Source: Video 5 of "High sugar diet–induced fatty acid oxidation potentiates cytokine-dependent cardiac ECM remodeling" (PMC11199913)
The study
The authors feed adult Drosophila a normal diet (0.15 M sucrose) or a high sugar diet (1 M sucrose) and study the heart, the extracellular matrix around it, and signals from the pericardial cells (nephrocytes flanking the heart), including the cytokine Upd3.

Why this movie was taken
It is the knockdown member of a set of three; Videos 3 and 4 show control flies (dot-Gal4; tub-Gal80ts) on normal and high sugar diet. Here the fly (dot-Gal4; tub-Gal80ts/UAS-upd3dsRNA) is on high sugar diet, with upd3 RNAi driven in the pericardial cells and temperature-controlled so that it is switched on in the adult. The preparation is a semi-intact adult female, with neighbouring pericardial cells and fat tissue removed to expose the heart. Single bright-field view of the second chamber of the cardiac tube, greyscale, no fluorescent marker, 20x water immersion lens. Captured at 100 fps for 10 s; playback stated as 100 fps. The file has 300 frames, so it was probably resampled. No clock or scale bar is visible in the frames supplied.

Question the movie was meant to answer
How does the heart chamber beat, in rate and regularity, in a high-sugar-fed fly with upd3 knocked down in its pericardial cells?

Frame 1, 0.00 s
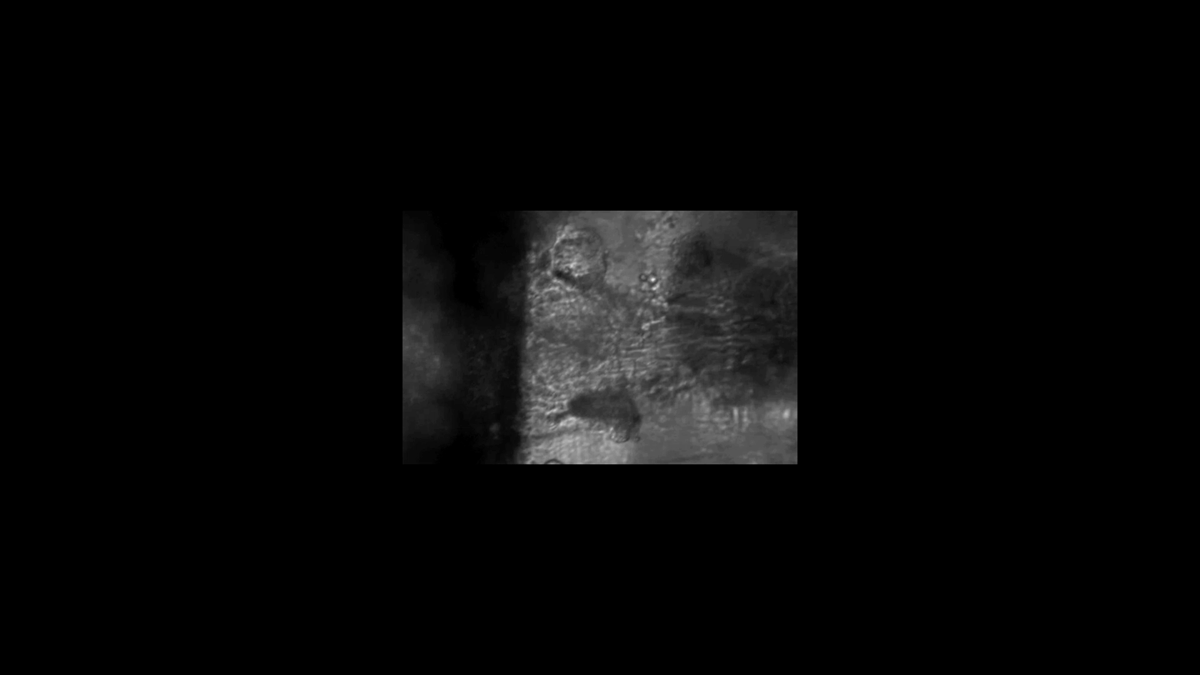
The adult fly heart is a muscular tube along the dorsal abdomen, built from paired cardiomyocytes whose mostly circular myofibrils squeeze the lumen and drive hemolymph. The beat is myogenic: pacemaker depolarisation admits calcium, the myofibrils contract, and calcium reuptake by SERCA together with elastic recoil of the wall and its matrix reopens the chamber. A sheet of longitudinal muscle underlies the tube, and a collagen-rich matrix links the heart to the flanking pericardial nephrocytes. These cells filter hemolymph and can also signal, for instance through Upd3, a cytokine that activates JAK/STAT in cells carrying the receptor Domeless. In this high-sugar-fed fly, upd3 is knocked down in the pericardial cells, so the movie asks how the chamber beats when that signal is reduced under dietary stress.

Here the second chamber lies exposed, and fine parallel fibres running along its axis are probably the longitudinal muscle. The rounded granular cell at its flank may be a remaining pericardial cell, and the dark body on the opposite side is probably residual tissue. Unlabelled contrast cannot show the knockdown or the matrix, and a single frame cannot tell whether the wall is contracted or relaxed; rate and regularity need the following frames.

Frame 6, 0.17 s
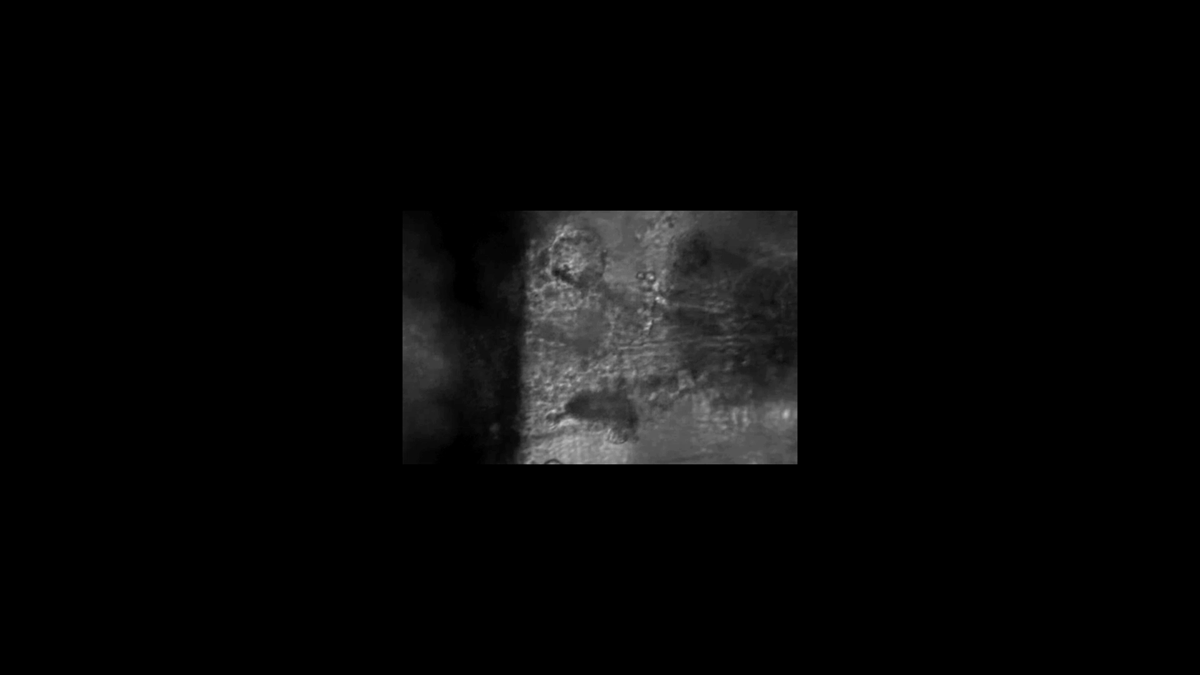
The chamber wall is finishing a relaxation and then nearly stops. Within about 0.1 s the rounded granular cell and the refractile bodies on one flank move outward and along the heart axis by similar amounts, while the lower margin of the chamber on the opposite flank also shifts outward. Some crimped longitudinal fibres look straighter, and a smoother area opens in the middle of the chamber. From 0.10 to 0.17 s these positions barely change.

Movement away from the axis on both sides, fast at first and then slowing, fits SERCA clearing calcium, the circular myofibrils releasing their grip, and elastic recoil of the wall and its attachments refilling the lumen, with the fibres drawn straight as the wall re-extends. The still period would then be the start of diastolic rest. The lumen edges themselves are not clearly traceable, partly because compression smooths the central texture, so opening is read from the flanks. One transition gives neither rate nor regularity, nor any effect of upd3 knockdown.

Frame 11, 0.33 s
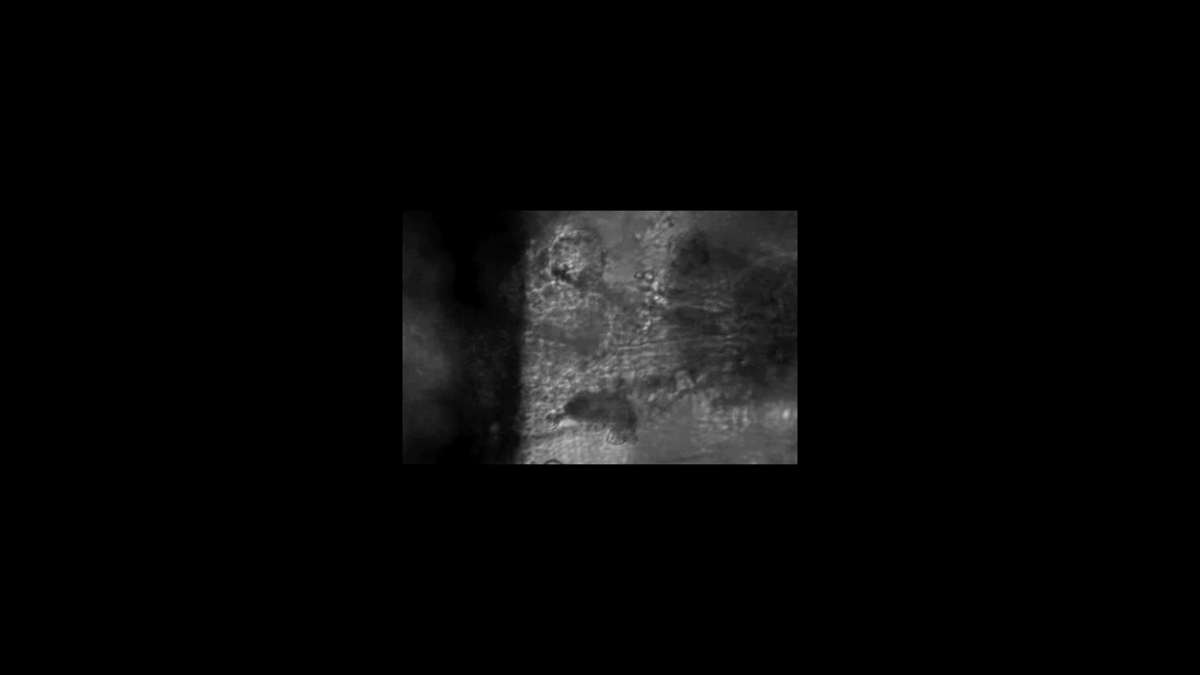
The chamber stays at rest, and the pause seen in the last note lasts through the whole interval. The wall, the smooth central area and the flanking cells hardly move. What remains is a very small creep of the granular cell and refractile bodies, in the same outward direction as the relaxation before it and getting slower all the time. The smooth area neither closes nor clearly widens.

A hold of roughly 0.2 s with such a fading outward tail favours diastole, with calcium low, the circular myofibrils slack, and the wall and its attachments still settling elastically. A contraction held at its peak, or the start of a new one, would not be expected to keep drawing the flank outward. Late filling could add to the creep, but the movie does not show hemolymph. Single small jumps of tissue between neighbouring frames here are within what compression can produce and are not read as muscle tension. With no complete cycle seen, rate and regularity remain unknown.

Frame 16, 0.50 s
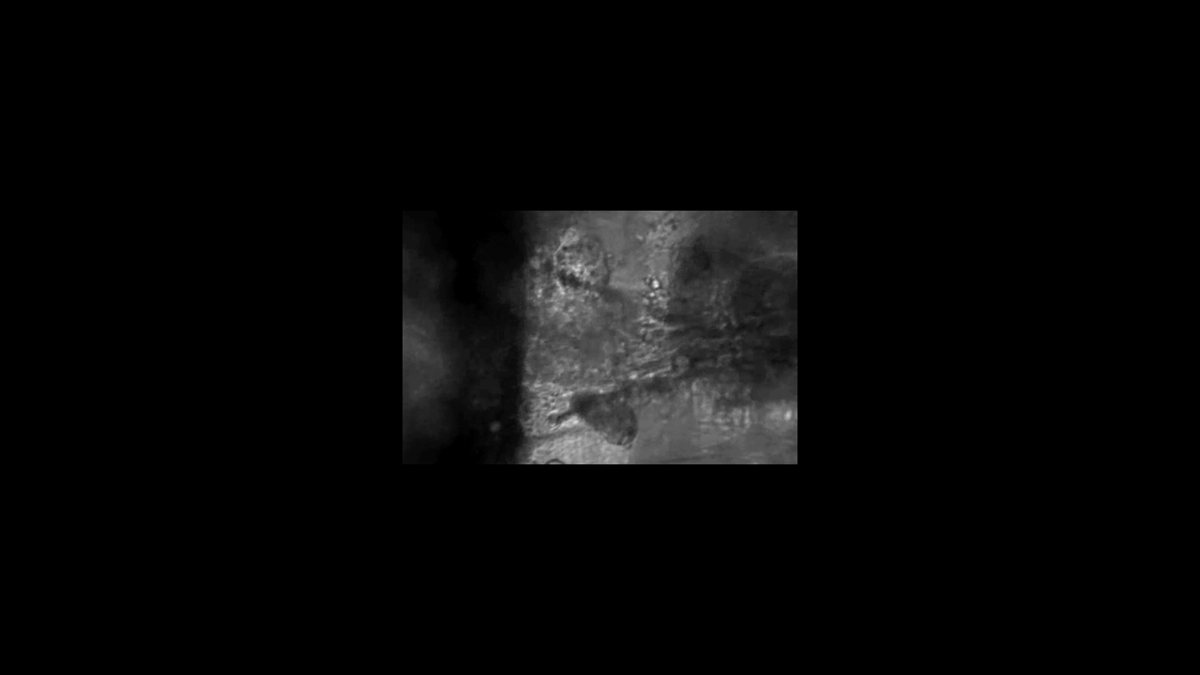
The cardiomyocytes of the chamber now contract, ending a quiet phase of about 0.3 s that began near 0.10 s. The wall barely moves until 0.37 s, is moving by 0.40 s, and most of the movement is over by 0.47 to 0.50 s. The refractile bodies and rounded granular cell on one flank move inward and along the axis, and a small round cell on the opposite flank is drawn toward the heart by clearly more. The dark tissue tilts: its tapered end is pulled along the axis, stretching its stalk, while its rounded free end swings away from the heart. The longitudinal fibres slant and bunch, and transverse bands appear farther along the tube, perhaps circular myofibrils or buckled wall.

Inward pull from both sides fits calcium entry and release triggering the circular myofibrils, with attached tissue dragged along through the matrix. It also strengthens the reading of the preceding pause as diastole. The central texture blurs and the lumen edges remain unclear, so narrowing is inferred from the approaching flanks and not measured as a diameter. Relaxation has not followed yet, and one interval cannot establish regularity or a knockdown effect.

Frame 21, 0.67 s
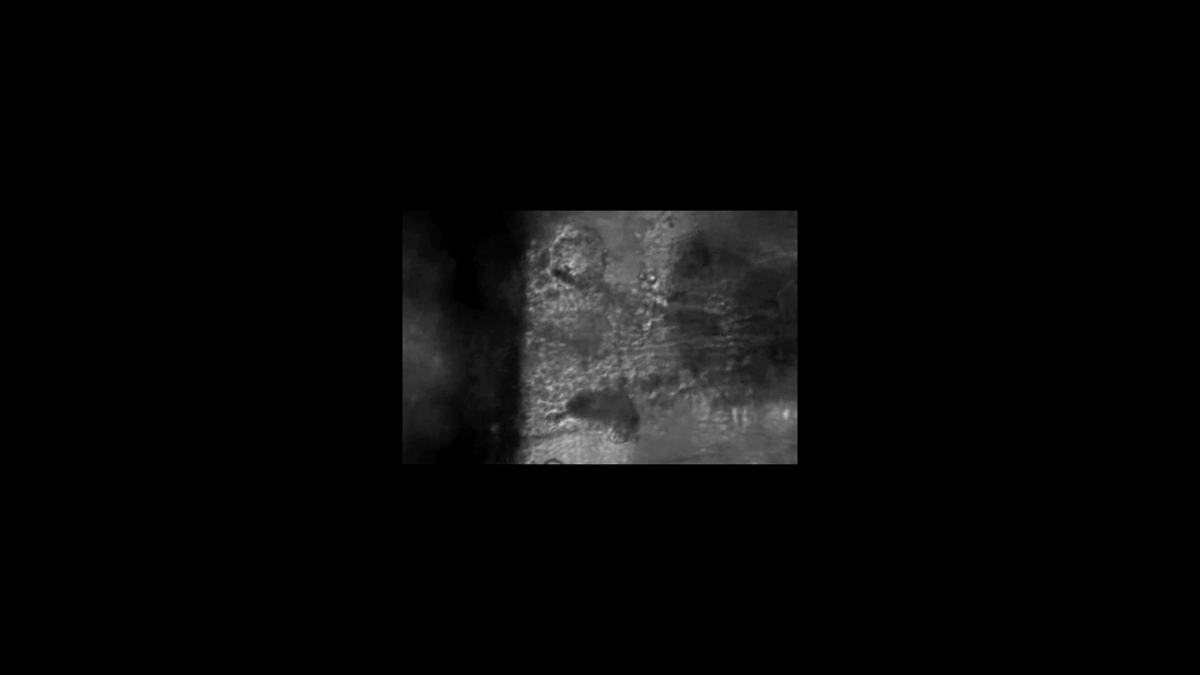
The cardiomyocytes now relax, completing the first contraction and release seen in full. The tissue holds its contracted position until 0.54 s, starts to shift by 0.57 s, moves most by 0.60 s and then slows, with over four fifths of the movement undone by 0.67 s. The granular cell and refractile bodies move outward, the small cell on the opposite flank moves away from the heart, and the dark tissue swings level again, its free end returning toward the chamber. The longitudinal fibres level out and the transverse bands fade as the smooth central area reopens.

This reversal fits SERCA lowering calcium so that the circular myofibrils let go, while elastic recoil of wall and matrix pulls the chamber open. It supports the earlier reading of the opening movement as relaxation, although the lumen edges remain unclear.

From the start of contraction to near-complete release takes about 0.3 s. The half-released states of the two relaxations, at 0.00 and 0.60 s, lie about 0.6 s apart, provisionally about 1.7 beats per second. One interval cannot show regularity, nor a knockdown effect without the control flies.

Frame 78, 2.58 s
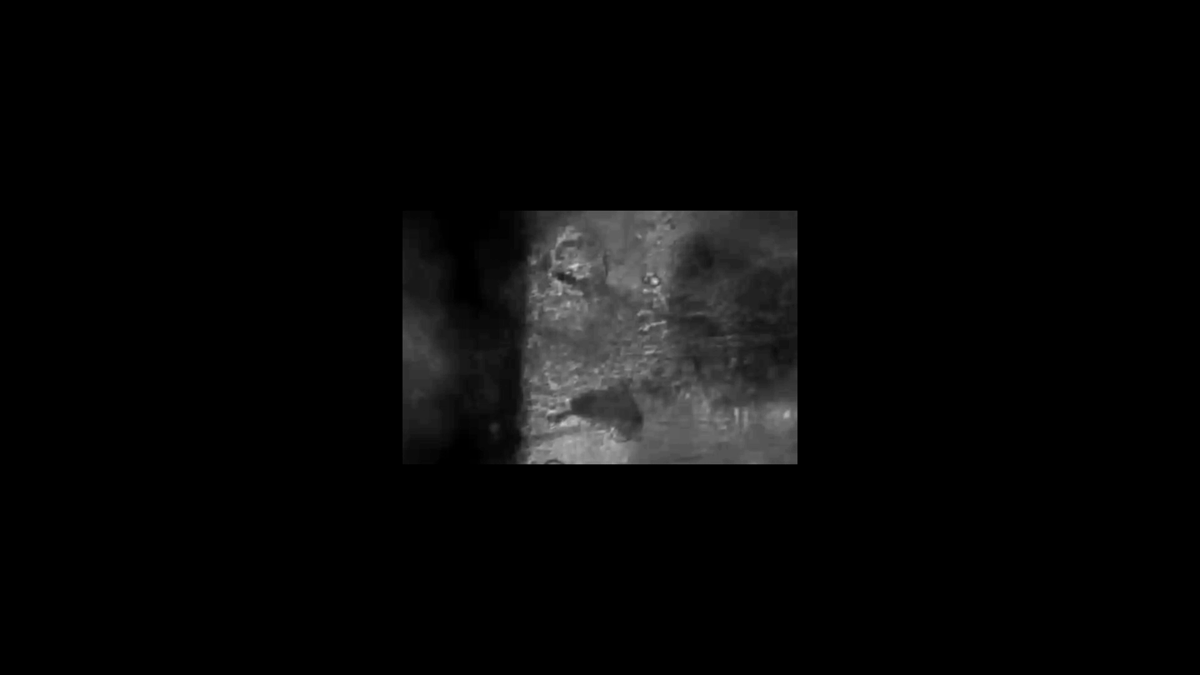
The cardiomyocytes go through three more contractions, beginning their fast inward pull near 1.05, 1.74 and 2.40 s, with a clear rest after each of the first two. In the last cycle the chamber finishes relaxing by about 2.07 s, and the wall and flanking cells then stay almost still until 2.34 s. By 2.47 s the longitudinal fibres slant and bunch and the dark tissue tilts, as in the earlier contraction. By 2.58 s the tissue is about a quarter of the way back, so the circular myofibrils are probably letting go again; compression blurs the fibres here, so their faintness is not a tissue change.

The rest position matches the earlier one and each pull moves the granular cell equally far, so recoil of wall and attachments still resets the chamber after each beat and the stroke is not fading.

Counting from the first contraction at about 0.43 s, the intervals are 0.62, 0.69 and 0.66 s, close to 1.5 beats per second. That is a fairly even rhythm so far, though three intervals cannot exclude occasional irregular beats, and any knockdown effect needs the control flies.

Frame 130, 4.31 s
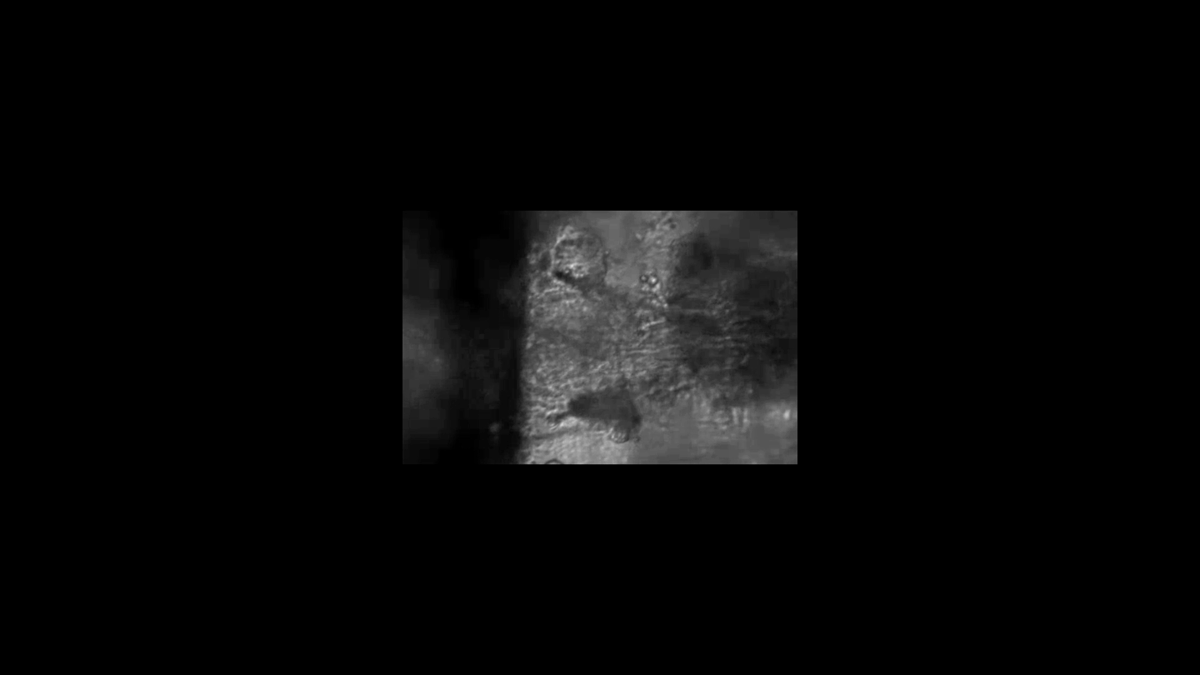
The pacemaker fires once too soon, and the rhythm then recovers. The release under way at 2.58 s is about four fifths complete by 2.68 s when the cardiomyocytes contract again, with the fast inward pull near 2.76 s, only 0.36 s after the previous one. This early beat draws the flanking granular cell as far as an ordinary beat does, slants the longitudinal fibres and tilts the dark tissue in the usual way, so the circular myofibrils had recovered enough to shorten fully; whether a less filled chamber ejected less cannot be seen. An early discharge of the pacemaker, an afterdepolarisation, or an impulse from elsewhere in the heart could each cause it.

The chamber then rests until about 3.41 s and contracts near 3.49 s, 0.73 s after the early beat. The early and following intervals together are shorter than two ordinary cycles, so the timing was probably reset: there is no full compensatory pause. The next beat comes near 4.14 s, after 0.65 s. Its fibres are steeply slanted by 4.21 s, and fibres and dark tissue are partway back at 4.31 s.

Form and attachments at matching phases are unchanged, so the early beat leaves no visible mechanical trace. Any knockdown effect still needs the controls.

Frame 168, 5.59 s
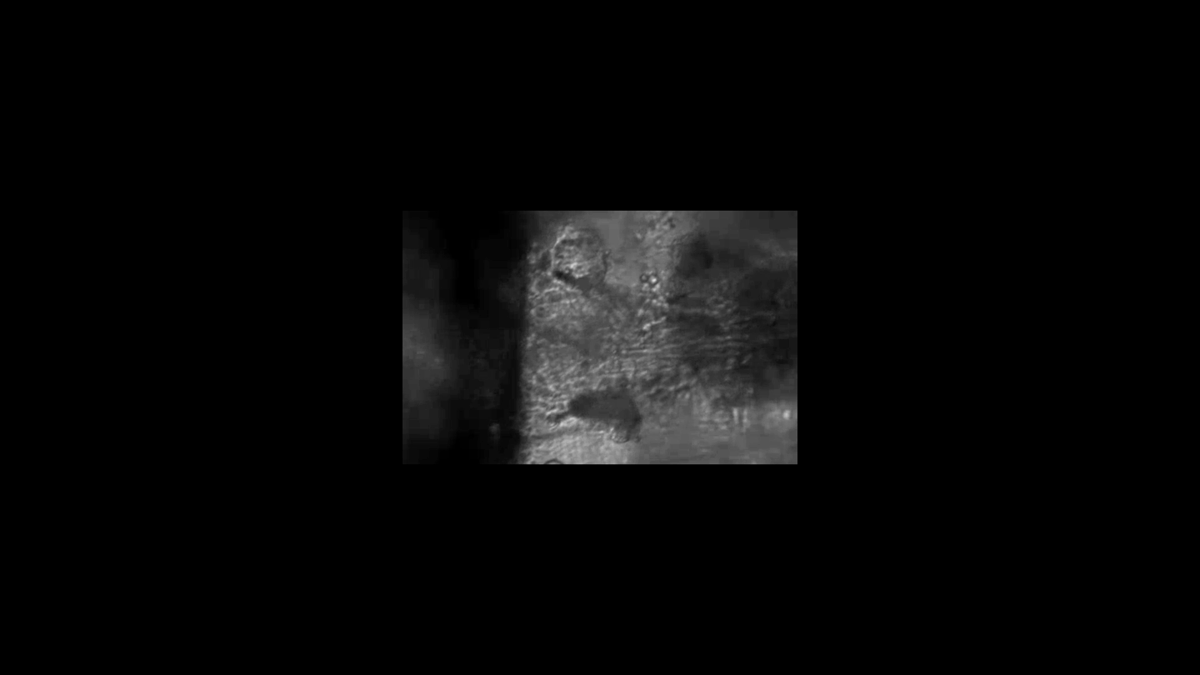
The cardiomyocytes keep beating with little visible change in mechanics, and this stretch is steadier than the last. Fast inward pulls come near 4.77 and 5.40 s. In the cycle between them the wall is still releasing at 4.92 s, is mostly open by 5.08 s and rests until just after 5.32 s. By 5.42 s the circular myofibrils are shortening again, as the longitudinal fibres slant and the dark flanking tissue tilts; this is strongest at 5.48 s and partly reversed at 5.59 s. The smooth central area regains its rounded outline at rest, which suggests that recoil of wall and attachments still reopens the chamber fully.

The two intervals that end here are 0.64 and 0.63 s, or a little under 1.6 beats per second, so no further early beat and no pause follows the one near 2.76 s. That fits a single premature discharge better than persistent irregularity, although a rare event could recur. Any knockdown effect still needs the controls.

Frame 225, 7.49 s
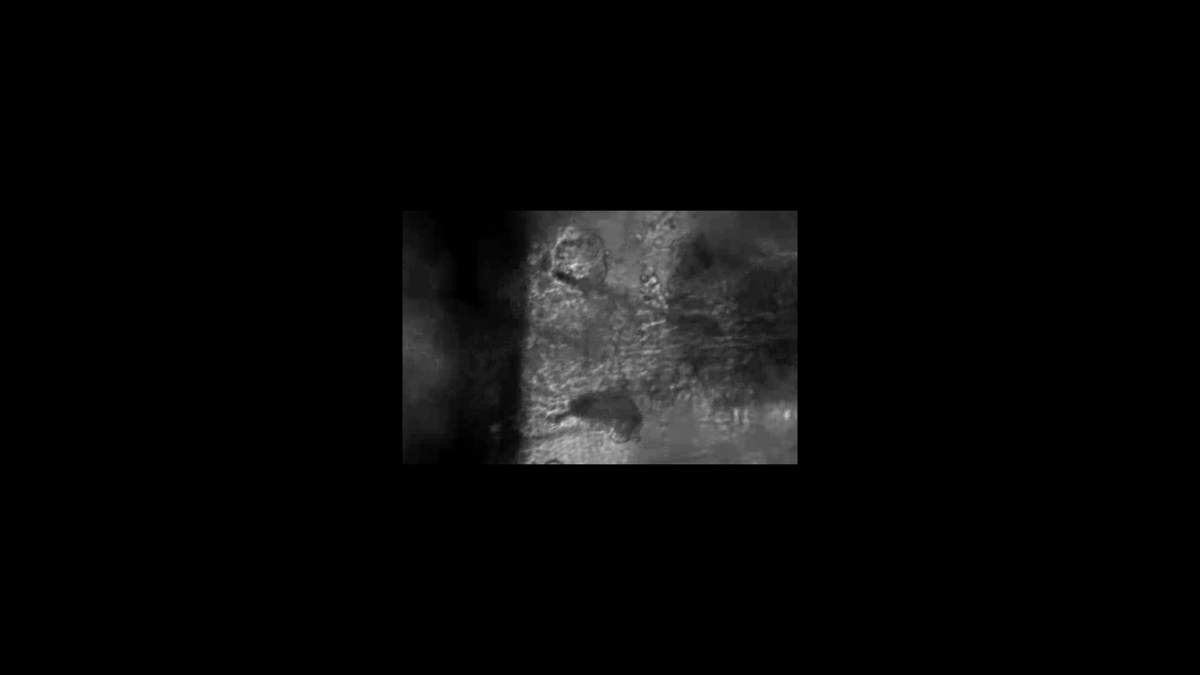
The cardiomyocytes keep the same beat, with no visible lasting change in chamber shape, attachments or flanking cells, so their work still looks well supported by calcium cycling and by recoil of wall and matrix. Three contractions occur, near 6.01, 6.65 and 7.31 s. In the last cycle the wall is still releasing at 6.82 s, is largely open by 6.99 s and rests through 7.22 s. By 7.32 s the smooth central area has lost its rounded outline and the dark flanking tissue has tilted, so the circular myofibrils are shortening. The longitudinal fibres slant most at 7.42 s and have partly levelled out by 7.49 s.

The intervals ending here are 0.61, 0.63 and 0.66 s. The first is the shortest apart from the early beat, and the later two lengthen slightly, but all stay near 1.5 to 1.6 beats per second. The pacemaker therefore runs fairly steadily, and the early beat near 2.76 s remains an isolated event. Whether upd3 knockdown contributes still needs the control flies.

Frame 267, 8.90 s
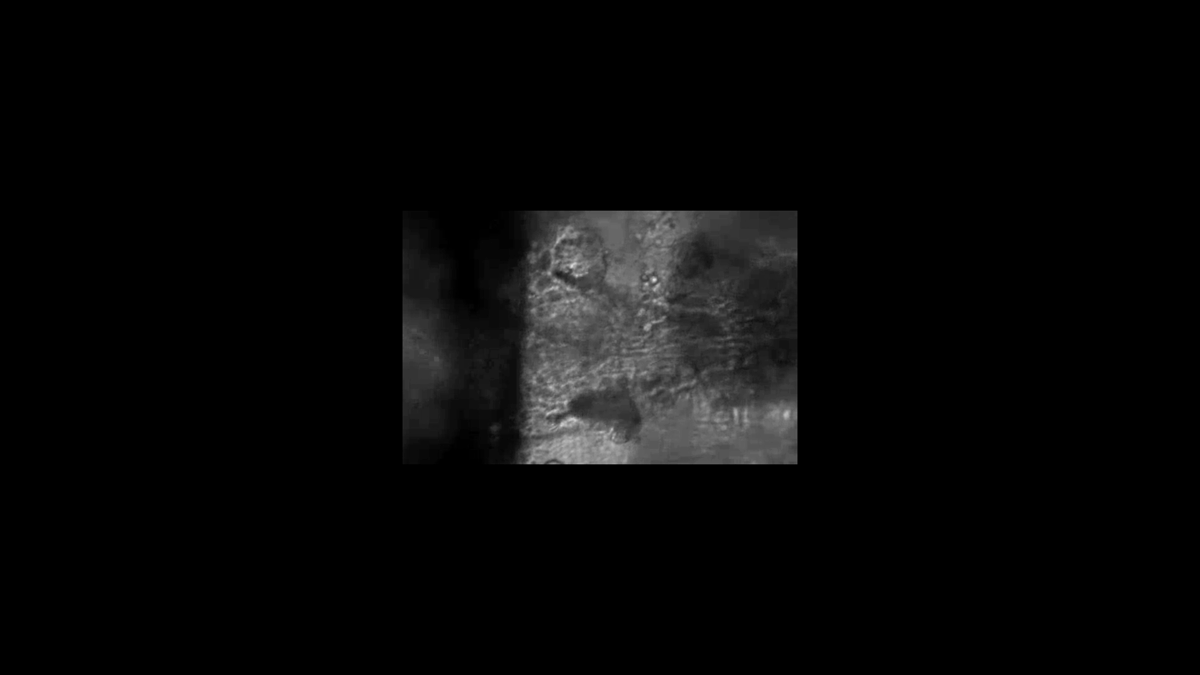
The cardiomyocytes keep beating with an unchanged stroke, but the pacemaker waits slightly longer before firing. Contractions come near 7.98 and 8.70 s, after intervals of 0.67 and 0.72 s. The wall is about four fifths released at 8.23 s, settles by about 8.39 s and rests through 8.63 s. It is contracted at 8.73 and 8.83 s, with the longitudinal fibres slanted and bunched and the dark flanking tissue tilted, and is about half released at 8.90 s.

The contracted part of the cycle, between half-rise and half-release, still lasts about 0.2 s. The extra time therefore lies in the rest, where slow depolarisation toward threshold probably sets the interval, rather than in contraction or release. The intervals have lengthened step by step from 0.61 s near 6 s, so this is a small drift in the movie, although its cause is not visible and chance variation is possible.

The resting chamber still regains its earlier form, so recoil looks intact. Overall, this heart beats near 1.5 times per second with modest variation, one early beat and no sustained arrhythmia; linking that to upd3 knockdown needs the controls.

